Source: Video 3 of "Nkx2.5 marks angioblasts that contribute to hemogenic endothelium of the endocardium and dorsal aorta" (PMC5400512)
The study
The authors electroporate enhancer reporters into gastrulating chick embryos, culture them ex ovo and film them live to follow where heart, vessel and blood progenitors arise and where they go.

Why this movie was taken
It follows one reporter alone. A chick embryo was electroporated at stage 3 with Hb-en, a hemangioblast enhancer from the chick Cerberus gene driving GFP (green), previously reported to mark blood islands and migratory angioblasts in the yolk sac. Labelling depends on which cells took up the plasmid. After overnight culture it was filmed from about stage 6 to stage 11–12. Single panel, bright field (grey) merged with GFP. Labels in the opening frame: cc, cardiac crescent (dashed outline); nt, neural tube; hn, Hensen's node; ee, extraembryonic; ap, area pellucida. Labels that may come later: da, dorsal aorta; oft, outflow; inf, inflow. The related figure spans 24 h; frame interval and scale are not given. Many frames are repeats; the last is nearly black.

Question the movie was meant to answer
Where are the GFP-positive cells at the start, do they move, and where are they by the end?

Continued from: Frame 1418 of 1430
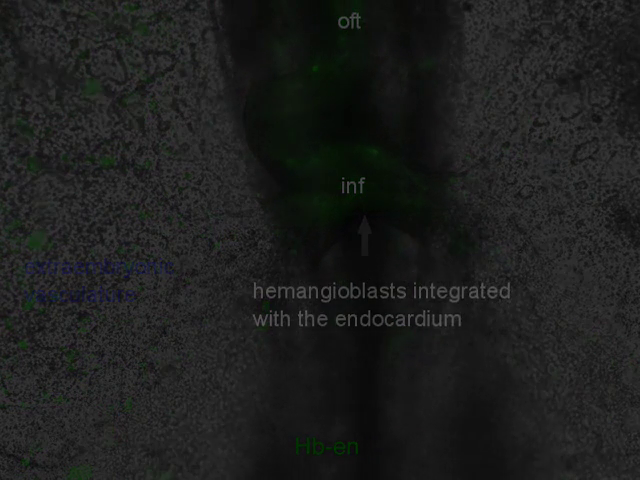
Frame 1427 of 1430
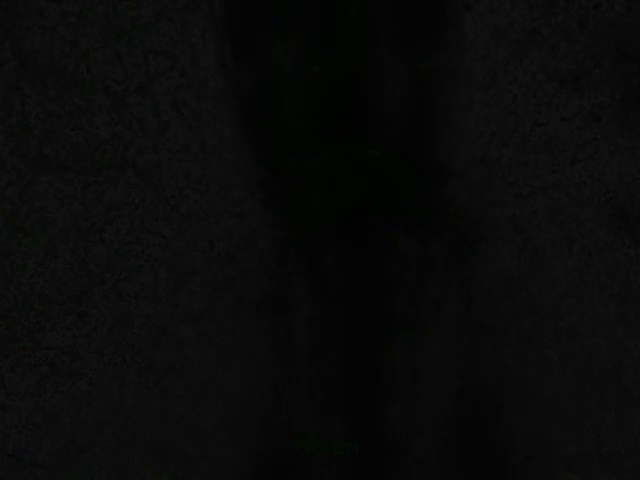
The embryo did not visibly change. The looped heart, the portal arch and the Hb-en-positive cells of the inflow and yolk sac hold their positions as the held stage 11-12 view sinks almost to black. The blocky, uniform signal now filling the heart is compression of a very dim image, not labelled cells spreading into the myocardium.

The film's answer therefore rests on the earlier live phases. Hb-en-positive cells began as a crowded population at the extraembryonic border plus scattered cells in the lateral and anterior mesoderm. Border cells first moved headward and slightly outward, and most stayed in the yolk sac. Cells nearer the embryo moved headward and inward, largely with the folding tissue: some lined up as probable aortic cords, and a posterolateral stream on the less labelled side reached its inflow arm. They end along the heart's core and inflow roots, with many still in the yolk sac. This fits a shared early program for blood, vessel and endocardial precursors, but does not show that any single cell could form all three.

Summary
Hb-en marks mesoderm that this movie places in future heart, vessel and yolk-sac regions. The frame interval is not given; about 70 distinct time points are shown, so if they span the figure's 24 h, each step is roughly 20 min. At about stage 6 (frames 407–553, one held moment), GFP-positive cells were crowded at the extraembryonic border, mainly on one side, and scattered through lateral and anterior mesoderm on both sides, sparing the midline. By 613 (held to 764) the axis had lengthened and the head was folding; cells near the heart field shifted headward and inward, while border cells shifted headward and slightly outward. By 866 paraxial cells had lined up as probable aortic cords, and lateral cells were streaming to the anterior intestinal portal. By 1022 the portal had moved tailward over an axis sliding headward, and the heart tube had a labelled core and two inflow arms. By 1364 (stage 11–12) the heart had looped and its labelled core, probably endocardium, curved with it. Many labelled cells remained in the yolk sac. The opening still shows the second live time point without GFP; the fades carry no biology.

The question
The movie answers much of this. At 419–431, cells lie at the extraembryonic border and scattered through lateral and anterior mesoderm; at 1364–1379, they lie along the heart from inflow to outflow, and in the extraembryonic vasculature. They move between 553 and 1117, with direction depending on where they start. Crescent and paraxial cells go headward and inward. Posterolateral cells on the less labelled side go headward, then stream inward, and can be followed as a group to the inflow arm (613–943). Most of the dense border population opposite stays in the yolk sac. Surrounding tissue moves in nearly the same direction and almost as fast, so active migration is suggested mainly by new alignments and strands. The caption's integration of hemangioblasts with endocardium fits their position, but cells cannot be followed inside the arm and incorporation into the lining is not shown.

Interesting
1. Paraxial labelled cells lined up head to tail (764–866) as the neural tube closed and somites appeared. Axial tissues may cue aortic assembly; in zebrafish, somite morphogenesis is needed for angioblasts to reach the midline (PMC8863375). The order is fairly certain, the cause a guess. Test: track cells while blocking VEGF or removing notochord or somites locally.

2. Yolk-sac labelling grew more one-sided, from about 2:1 to about 5:1 in far-lateral labelled spots, while the sparser side's posterolateral cells streamed into its inflow arm. Starting distance from the embryo may decide whether a cell enters the heart or stays in the yolk sac. The stream is clear, the ratios are approximate, and uneven electroporation limits this to one embryo. Test: photoconvert border or posterolateral cells on one side and follow them, with a ubiquitous co-electroporated reporter.

3. Border cells first moved slightly outward (553–613), then changed from dispersed to clumps and strands (764–866), and many never entered the embryo. Earlier work traced Hb-positive cells into extraembryonic aggregates, blood islands and yolk-sac vessels (PMC3273444). Clumps could be blood islands and strands endothelium, suggesting that local signals divide the population. The change is clear, the fates uncertain. Test: stain for endothelial and blood markers, and transplant border cells into the heart field.

